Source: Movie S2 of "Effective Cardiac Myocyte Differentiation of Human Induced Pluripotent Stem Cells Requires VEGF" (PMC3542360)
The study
The authors test a protocol for turning human induced pluripotent stem cells (hiPSCs) into cardiac myocytes, using lines of different origin. Cells grown as a confluent monolayer on Matrigel receive Activin A and BMP-4 for 24 hours, then VEGF (5 or 10 ng/mL) for 72 hours, then RPMI1640 with complete B27 supplement.

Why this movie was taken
It is the middle of three time points filmed for the line UCBiPS7, made from human umbilical cord blood mononuclear cells with lentivirus (transgene integrated: OCT4, SOX2, KLF4, C-MYC). The culture is roughly 15 to 16 days after differentiation began (inferred from the text). One panel, a colour light-microscope view at 25x with black bars at the sides. No fluorescent marker is mentioned, so colours and dark or brown areas report no specific molecule. No drug is mentioned. No clock or scale bar is visible in the supplied frames; frame interval and playback speed are not stated.

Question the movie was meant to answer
Does the differentiated culture show any movement at this stage, and if so where in the field, how regularly, and how far do different areas move together?

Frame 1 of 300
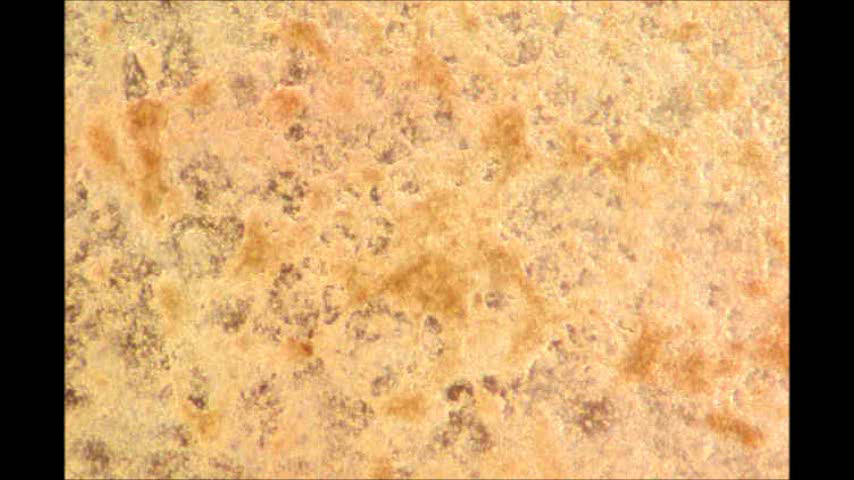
This culture is a differentiated sheet of cord-blood-derived iPS cells, about two weeks after Activin A and BMP-4 pushed the monolayer toward mesoderm and VEGF supported the next, cardiovascular steps. Such protocols usually yield a mixture: cardiac myocytes alongside fibroblast-like, endothelial and other cells. In young cardiomyocytes, pacemaker currents and rhythmic calcium release from the sarcoplasmic reticulum can trigger action potentials without any nerve. Calcium entering through L-type channels, amplified by ryanodine receptors, then lets myosin pull on actin in still-disorganised sarcomeres. Gap junctions carry the excitation to neighbours, while cell adhesions and matrix also drag along cells that cannot contract. The movie therefore asks whether this line has built working contractile tissue, and whether its patches share one rhythm or beat separately.

At this moment the cells form a confluent, uneven layer with no bare substrate evident. Denser, blurred patches probably mark places where cells have piled up out of focus, and the coarse dark granules gathered in clusters and arcs may be vesicle-rich, stressed or dying cells, or debris lying on them. Without a marker, neither feature identifies myocytes, and a single frame cannot tell whether the tissue is resting, contracting or quiescent.

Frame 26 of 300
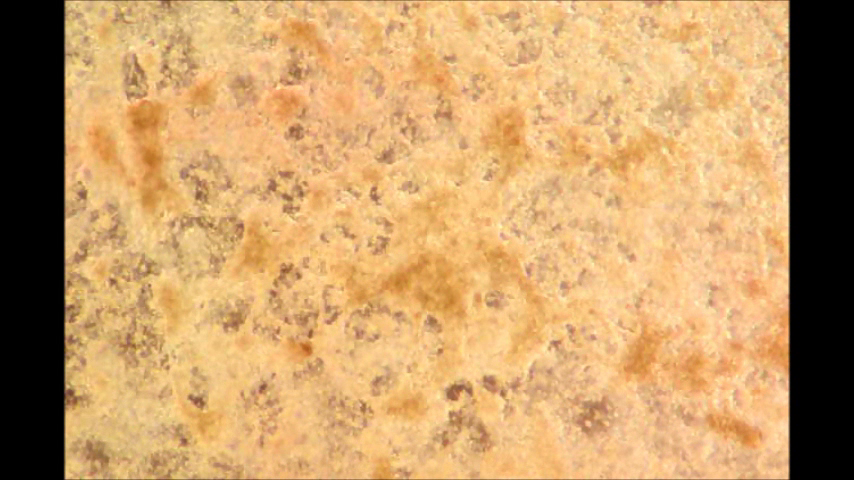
The sheet makes its first visible contraction here, and only one part of it takes part. The tissue holds still until about frame 23. Then, within two or three frames, the two ends of the dense strand near the left edge draw toward its middle, shortening it by roughly 4%, and the neighbouring granule-laden cells are tugged toward it. The central and farther patches do not move, so stage drift is excluded, and crawling or growth would not produce a long pause followed by so abrupt a pull.

Because the movement converges on the strand itself, the contracting myocytes probably lie in or just beneath it, aligned along its length. They would have fired together, with calcium freeing actin for myosin. The granular cells beside the strand probably serve as passive markers of that pull and need not be contractile. The still state before it was rest. Whether the activity spreads, relaxes or repeats cannot be told yet.

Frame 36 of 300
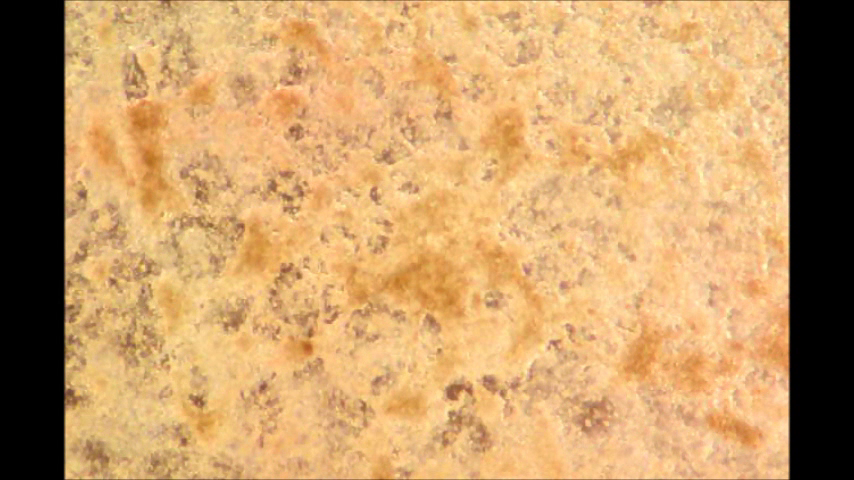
The contraction now reaches the centre of the sheet while the strand is still shortened. The strand holds its contracted shape through the whole interval. About ten frames after it started, from frame 34, tissue over a broad area begins to converge on the large central dense patch. The wedge-shaped patch, the ring of granule-laden cells and the compact spot below it move in from one side, and the cells beyond the patch move in from the other. By frame 36 the movement has passed half its size, while the patches farthest from the strand remain still.

Opposite margins moving toward each other means active shortening in the middle, not drift. The whole domain starts within about two frames, so its myocytes are probably well coupled. The gap after the strand is much longer, which suggests that excitation was held up between the two areas, for instance by a narrow or weakly coupled bridge of myocytes. Two independent pacemakers remain possible after only one event.

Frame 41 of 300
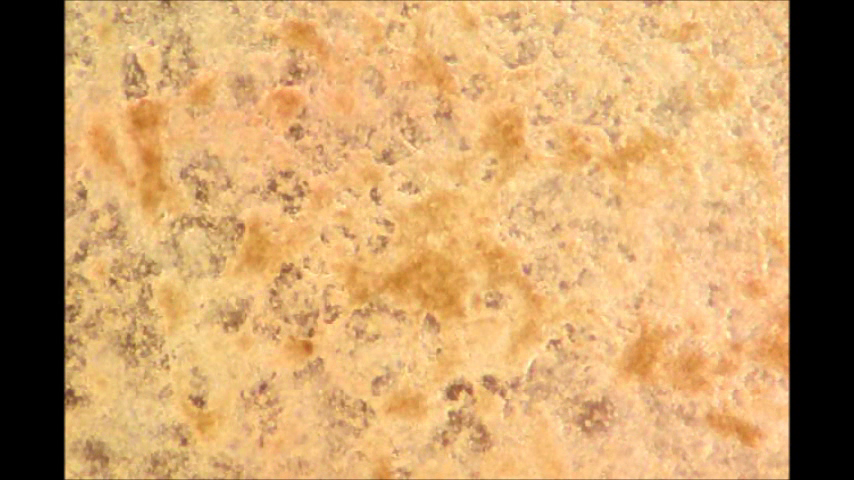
Contraction and relaxation now run side by side in different parts of the sheet. The central domain completes its shortening by about frame 40, and the dense patch above it follows by a frame or two. The streak of dense patches beyond the centre is pulled together at about frames 38 to 39, and the bar-shaped patch and its neighbours farthest from the strand begin to move at frame 41. Meanwhile the strand, which moved first, starts to lengthen again.

Activity has therefore spread in steps from the strand through the centre to the far side, with each area starting fairly abruptly. Such an order is what an impulse passing between myocyte islands through gap junctions would produce, although voltage is not seen. Contraction order alone is not a map of excitation: in other hiPSC-myocyte sheets, one electrical wave evoked contraction from several sites [PMC7511828]. The strand's early return is probably its myocytes clearing calcium while the later areas are still firing.

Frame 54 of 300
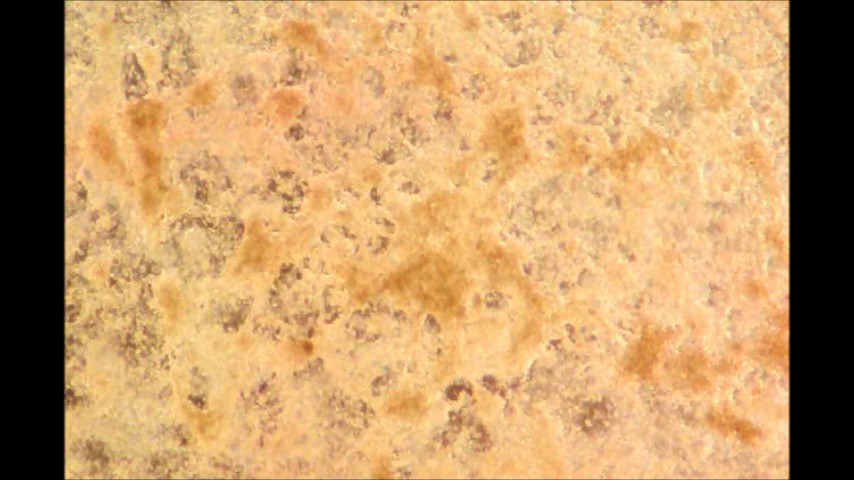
The first activation finishes its spread and begins to let go in the order in which it arrived. The strand drops most of the way back to its resting length within a few frames, by about frame 45. The central domain stays shortened until about frame 52 and is then nearly halfway relaxed by frame 54. The far streak has largely recoiled by then, whereas the bar-shaped patch and its neighbours are still fully contracted.

Strand and centre each stay shortened for roughly 18 to 19 frames, so the late release of the centre reflects its late start and not a different kind of contraction. The held shortening suggests a long action-potential plateau with continuing calcium entry, followed by calcium removal through SERCA and the sodium–calcium exchanger and by cross-bridge detachment. None of these is imaged here. Because the strand relaxes while the centre still pulls, the two areas contract independently enough that one is not simply dragging the other.

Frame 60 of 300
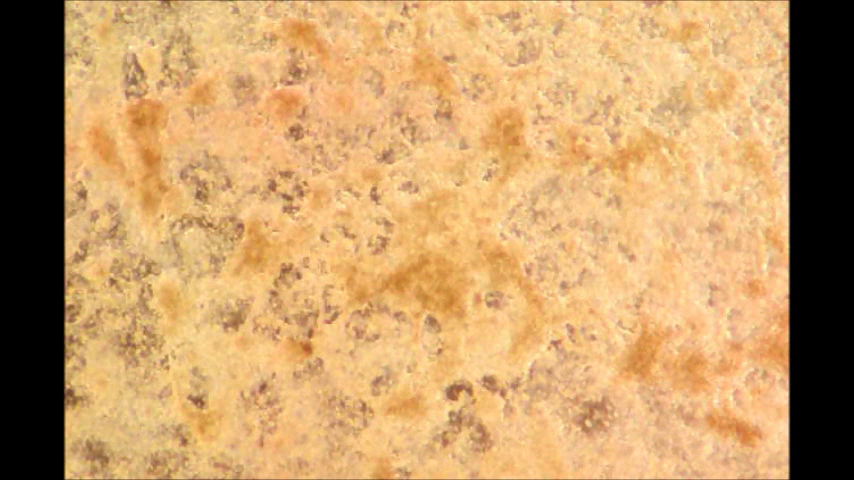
The sheet is relaxing, and the last areas to contract are the last to let go. The central domain and the compact spot at its margin return about three-quarters of the way to rest by frame 60. The bar-shaped patch and its neighbours, still contracted at the start, pass their halfway point at about frame 58. The strand is already close to its resting shape.

The first beat thus ends as a relaxation wave that follows the same route as the contraction, from the strand through the centre to the far side. Myocytes in each area probably clear calcium in turn, so cross-bridges detach and the stretched cells and matrix recoil. Full recoil toward the former arrangement argues for reversible muscle shortening and against migration or rearrangement. One complete beat shows coordination between areas, but it cannot yet show a rhythm.

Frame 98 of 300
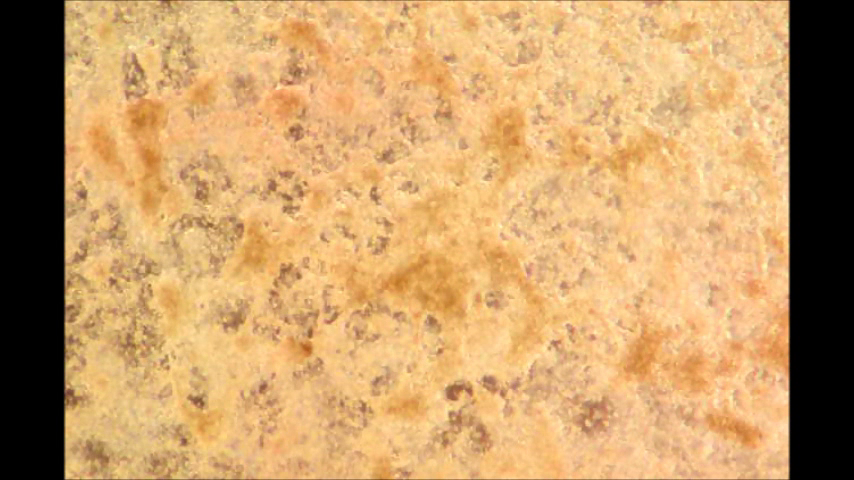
The sheet completes its relaxation slowly and then rests. The rapid part of the return is over, but the central domain and the far patches still hold roughly a fifth of their shortening at the start of the interval. They creep back over the next several tens of frames until almost none remains by frame 98. No area contracts anew.

A fast recoil followed by a slow tail has been described in other hiPSC-myocyte sheets, where it was linked to SERCA and sodium–calcium exchange [PMC7511828]. Here it could equally reflect viscous settling of the matrix and the non-contractile cells. The long quiet phase probably corresponds to diastole, with pacemaker currents and spontaneous calcium release bringing the membrane slowly toward threshold. The cycle must be several times longer than the roughly 18-frame contraction, if the sheet is rhythmic at all.

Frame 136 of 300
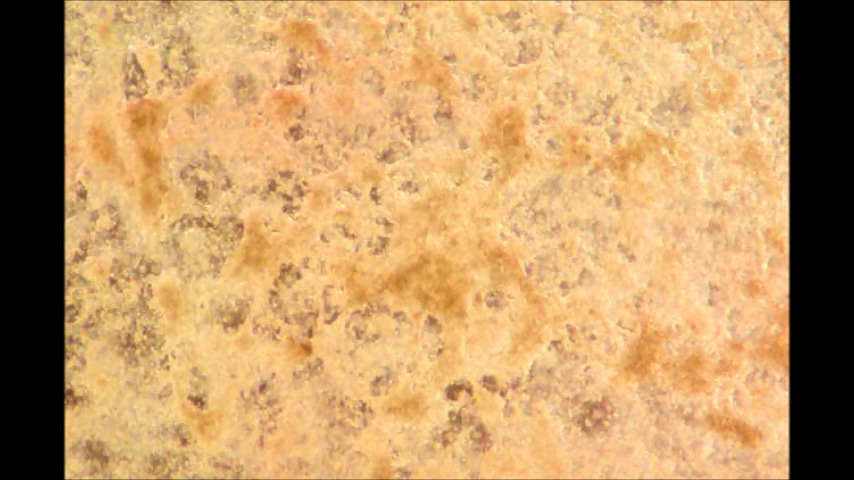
The tissue is at full mechanical rest. The strand, the central domain and the far patches hold their shape and spacing throughout, and no area twitches even briefly. This gives a clean picture of the relaxed sheet, against which the earlier shortening can be recognised.

The granules' steady positions suggest that they are attached to the sheet, which supports using them as markers of its movement. The tissue shows no slow tightening, so the myocytes have probably kept resting calcium low enough to avoid contracture. More than 110 frames have passed since the strand first contracted. A slow pacemaker would fit so long a pause, but so would a single discharge that happened to spread across the field. Cooling on the microscope stage could also slow firing, though the temperature is not given.

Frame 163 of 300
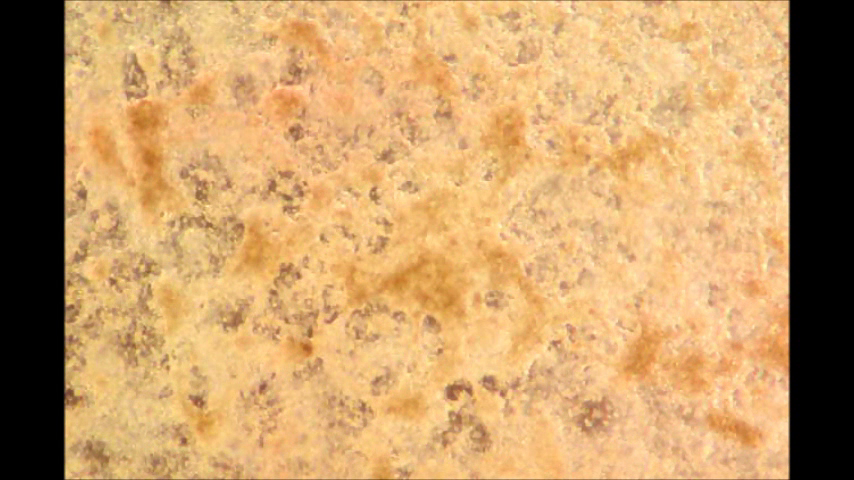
The sheet begins its second beat, and again the dense strand leads. After a long rest, the strand shortens abruptly at frame 153, about 129 frames after its first contraction. Its ends draw together by the same amount as before, and it then stays shortened. The central domain remains still for a further ten frames and has just begun to converge on the central dense patch at frame 163. The far patches have not moved.

Recurrence at one site, with the same size and the same delay to the centre, makes a chance discharge unlikely. It favours a slow pacemaker in or near the strand, or one outside the view whose impulse reaches the strand first. The repeated ten-frame gap also makes two independent pacemakers less likely and supports a delayed connection between strand and centre. The equal size suggests that the same myocytes were recruited with similar calcium release, although calcium is not imaged.

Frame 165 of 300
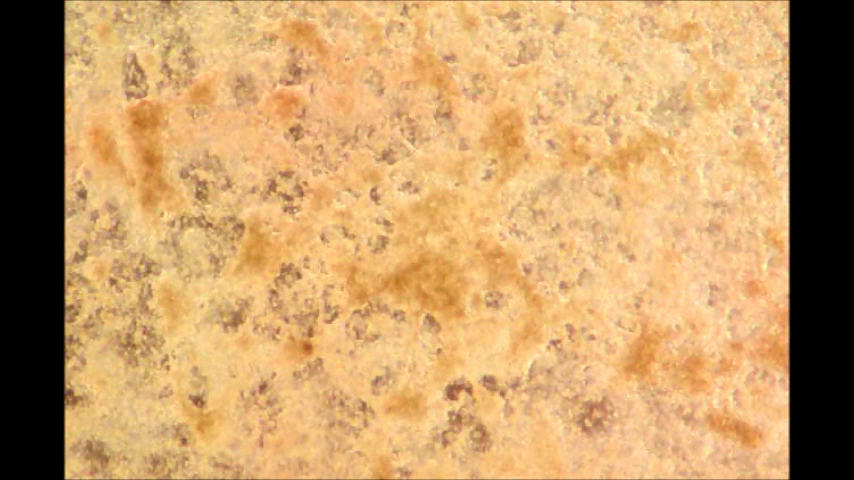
The central domain is contracting, as it did in the first beat. Within these two frames its shortening climbs from about 60% to about three-quarters of its full size. The wedge-shaped patch, the ring of granule-laden cells and the cells beyond the central dense patch all move toward it, and the dense patch above joins in. The strand is still held short, while the bar-shaped patch and its neighbours have not yet moved.

Many cells across a wide area speed up together, faster than a slow mechanical tug would be expected to creep through soft tissue. Rapid electrical spread through gap junctions within this domain is the likelier cause, with each myocyte then releasing its own calcium. Strand and centre now overlap in contraction, and the centre again starts about ten frames later.

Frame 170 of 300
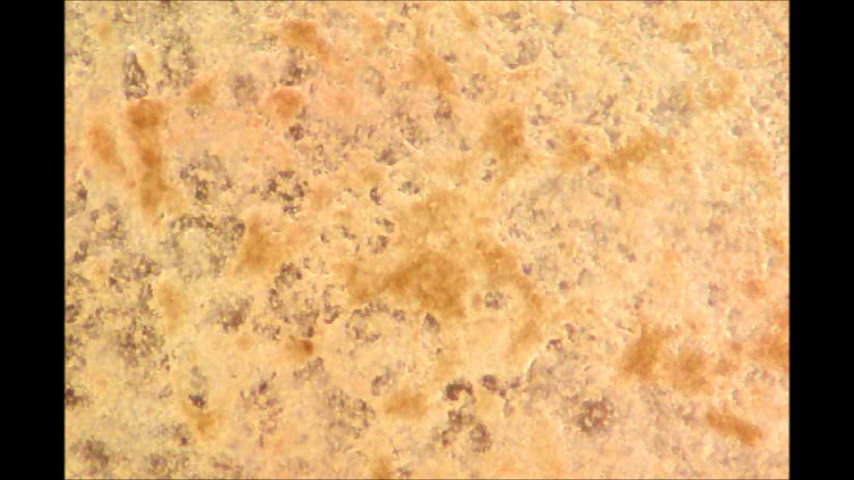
The second beat spreads to the far side of the sheet. The central domain reaches full shortening and holds it. The streak of dense patches beyond the centre contracts at about frame 167, and the bar-shaped patch and its neighbours start at about frame 169. The strand meanwhile begins to lengthen, and by frame 170 it has given back over a third of its shortening.

The order matches the first beat: strand, centre, streak, then the patches farthest from the strand, with nearly the same delays. A fixed sequence suggests that these areas share one excitation path, with pauses where few or poorly coupled myocytes link them. In neonatal rat heart cultures rich in non-conducting cells, myocytes keep conducting by forming branching networks [PMC6438583], and a similar patchwork could exist here. That remains a guess without staining.

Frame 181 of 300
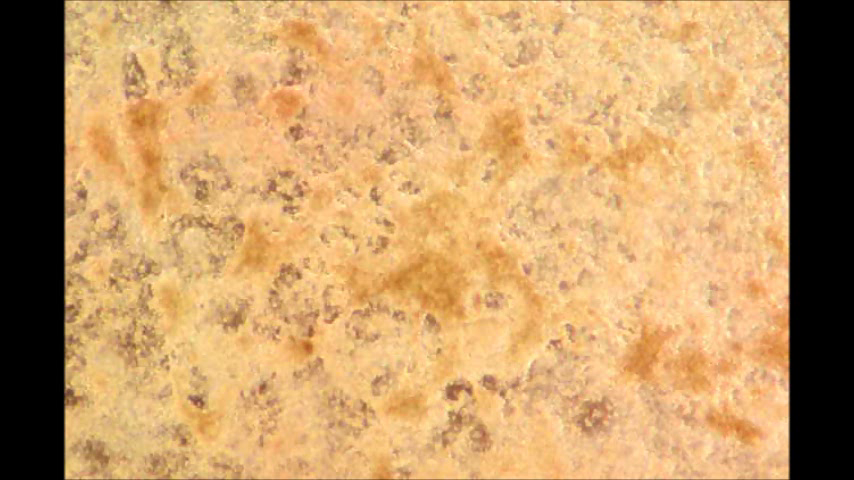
The second beat is at its fullest extent and begins to release. The strand returns nearly to its resting length early in the interval. The central domain stays shortened until about frame 179 and has started to recoil by frame 181, when the narrowed wedge-shaped patch is also letting go. The far streak has almost finished relaxing, but the bar-shaped patch and its neighbours remain fully contracted.

The central domain again holds its shortening for about as long as in the first beat, so its myocytes probably repeat the same action potential and calcium transient. The streak lets go after only about 12 frames. This could mean briefer activation there, or passive tissue pulled back as the stronger centre changes. Relaxation follows the order of activation for the strand, the centre and the bar-shaped patch.

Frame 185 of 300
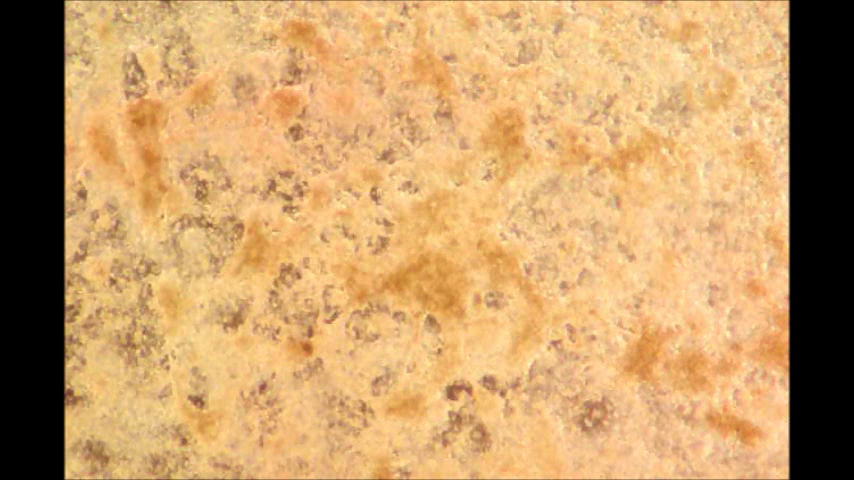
The central domain relaxes quickly. The wedge-shaped patch, the ring of granule-laden cells and the cells beyond the central dense patch move back outward together, so that only about a fifth to a third of the shortening remains by frame 185. The strand is already near rest, while the bar-shaped patch and its neighbours are only starting to let go.

The synchronous recoil over so wide an area mirrors the synchronous start and again points to well-coupled myocytes within this domain. Calcium is probably being returned to the sarcoplasmic reticulum and expelled by the sodium–calcium exchanger, so that stretched cells and matrix can pull the tissue back. The far patches still pull after the centre has let go, so they must generate force of their own and are not merely dragged by it.

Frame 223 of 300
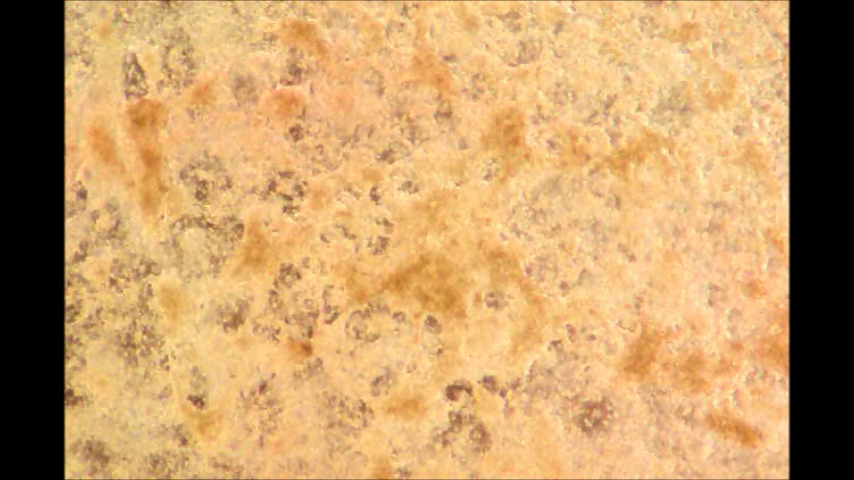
The second beat ends and the sheet returns to rest. The bar-shaped patch and its neighbours relax last, passing halfway at about frame 187. The small residual shortening elsewhere fades over the next few tens of frames. By frame 223 the strand, the central domain and the far patches all lie close to their former resting positions, and no new contraction has begun.

Two complete beats have now followed the same route and recoiled to the same arrangement. This supports a slow shared rhythm, with pacing from in or near the strand, though one interval of about 129 frames cannot show how regular it is. The long diastole probably reflects slow pacemaker depolarisation in immature myocytes or a cool stage. Without a frame interval it cannot be turned into a rate.

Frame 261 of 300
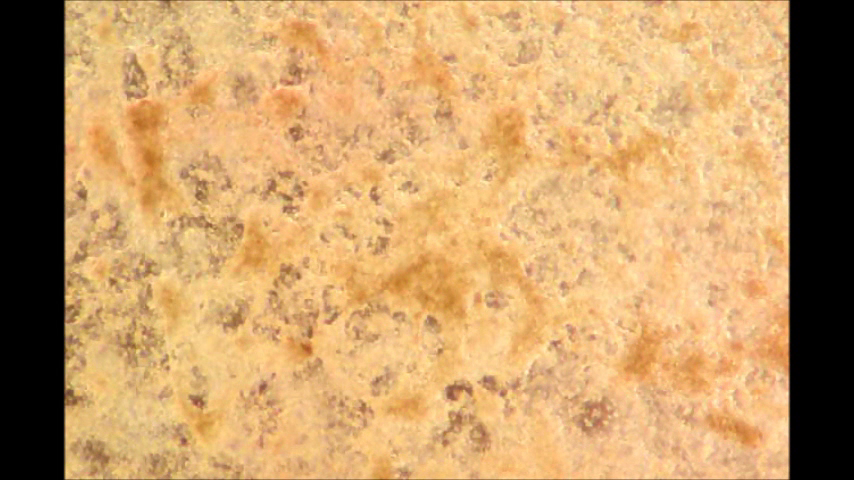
The sheet begins its third beat, in the same dense strand as the first two. The layer stays at rest until about frame 254. Then, within a few frames, the strand's ends draw together as before, and the adjoining granular arc is tugged toward it. The central domain and the far patches stay in place up to frame 261, which rules out stage drift.

The strand's shortening has the same pattern and size as in the earlier beats, so the same group of myocytes is probably firing again. A third recurrence at one site strongly favours a slow pacemaker in or near the strand, or an impulse that always enters the view there. The interval since the second beat is about 102 frames, shorter than the previous 129, so the rhythm is slow and not strictly regular. The centre may still follow, since it lagged the strand by about ten frames before.

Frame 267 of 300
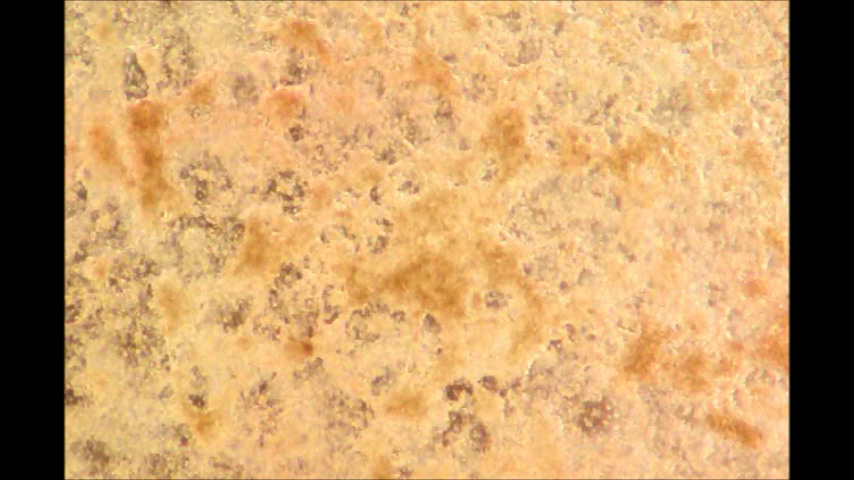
The third beat passes from the strand to the centre. The strand remains fully shortened, which is expected because it held for about 18 frames in both earlier beats. From frame 265 the wedge-shaped patch, the ring of granule-laden cells and the compact spot below it converge once more on the central dense patch, reaching roughly two-thirds of their full movement by frame 267. The far patches are still.

The centre again lags the strand by about eleven frames. The cycle length changed from 129 to 102 frames, yet this delay barely changed. Two unlinked pacemakers would be expected to drift apart, so the areas are almost certainly coupled, with a slow step between them. Gap-junction conduction through a sparse bridge is the likeliest link, although a stretch-triggered response in the centre is also possible.

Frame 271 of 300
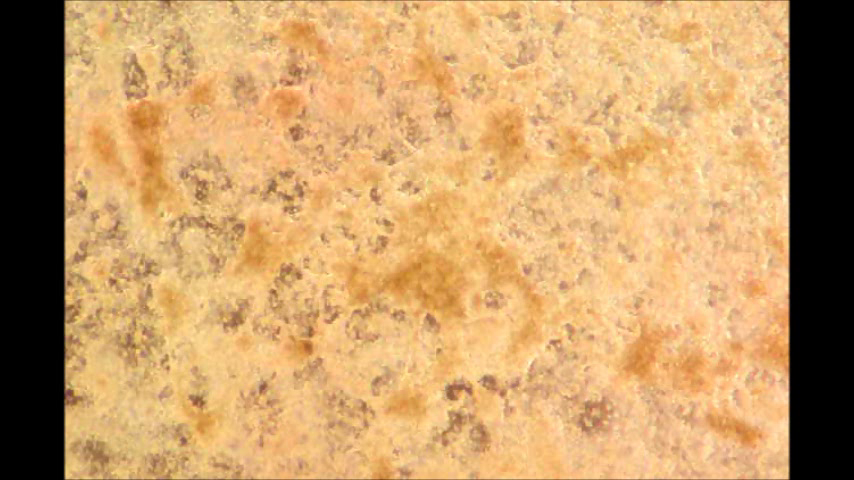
The third beat spreads on beyond the centre. The central domain nears full shortening, with the cells beyond the dense patch drawn toward it. The streak of dense patches farther from the strand contracts at about frames 269 to 271, and the bar-shaped patch and its neighbours show the first hint of movement at frame 271. The strand just begins to let go. The image also sharpens slightly in the last frame, but the movement had built up over several frames before that.

The route is the same as in the two earlier beats. Such repeatability suggests a fixed anatomical path through the sheet, probably set by where myocytes are dense and connected, and not by chance firing of separate islands.

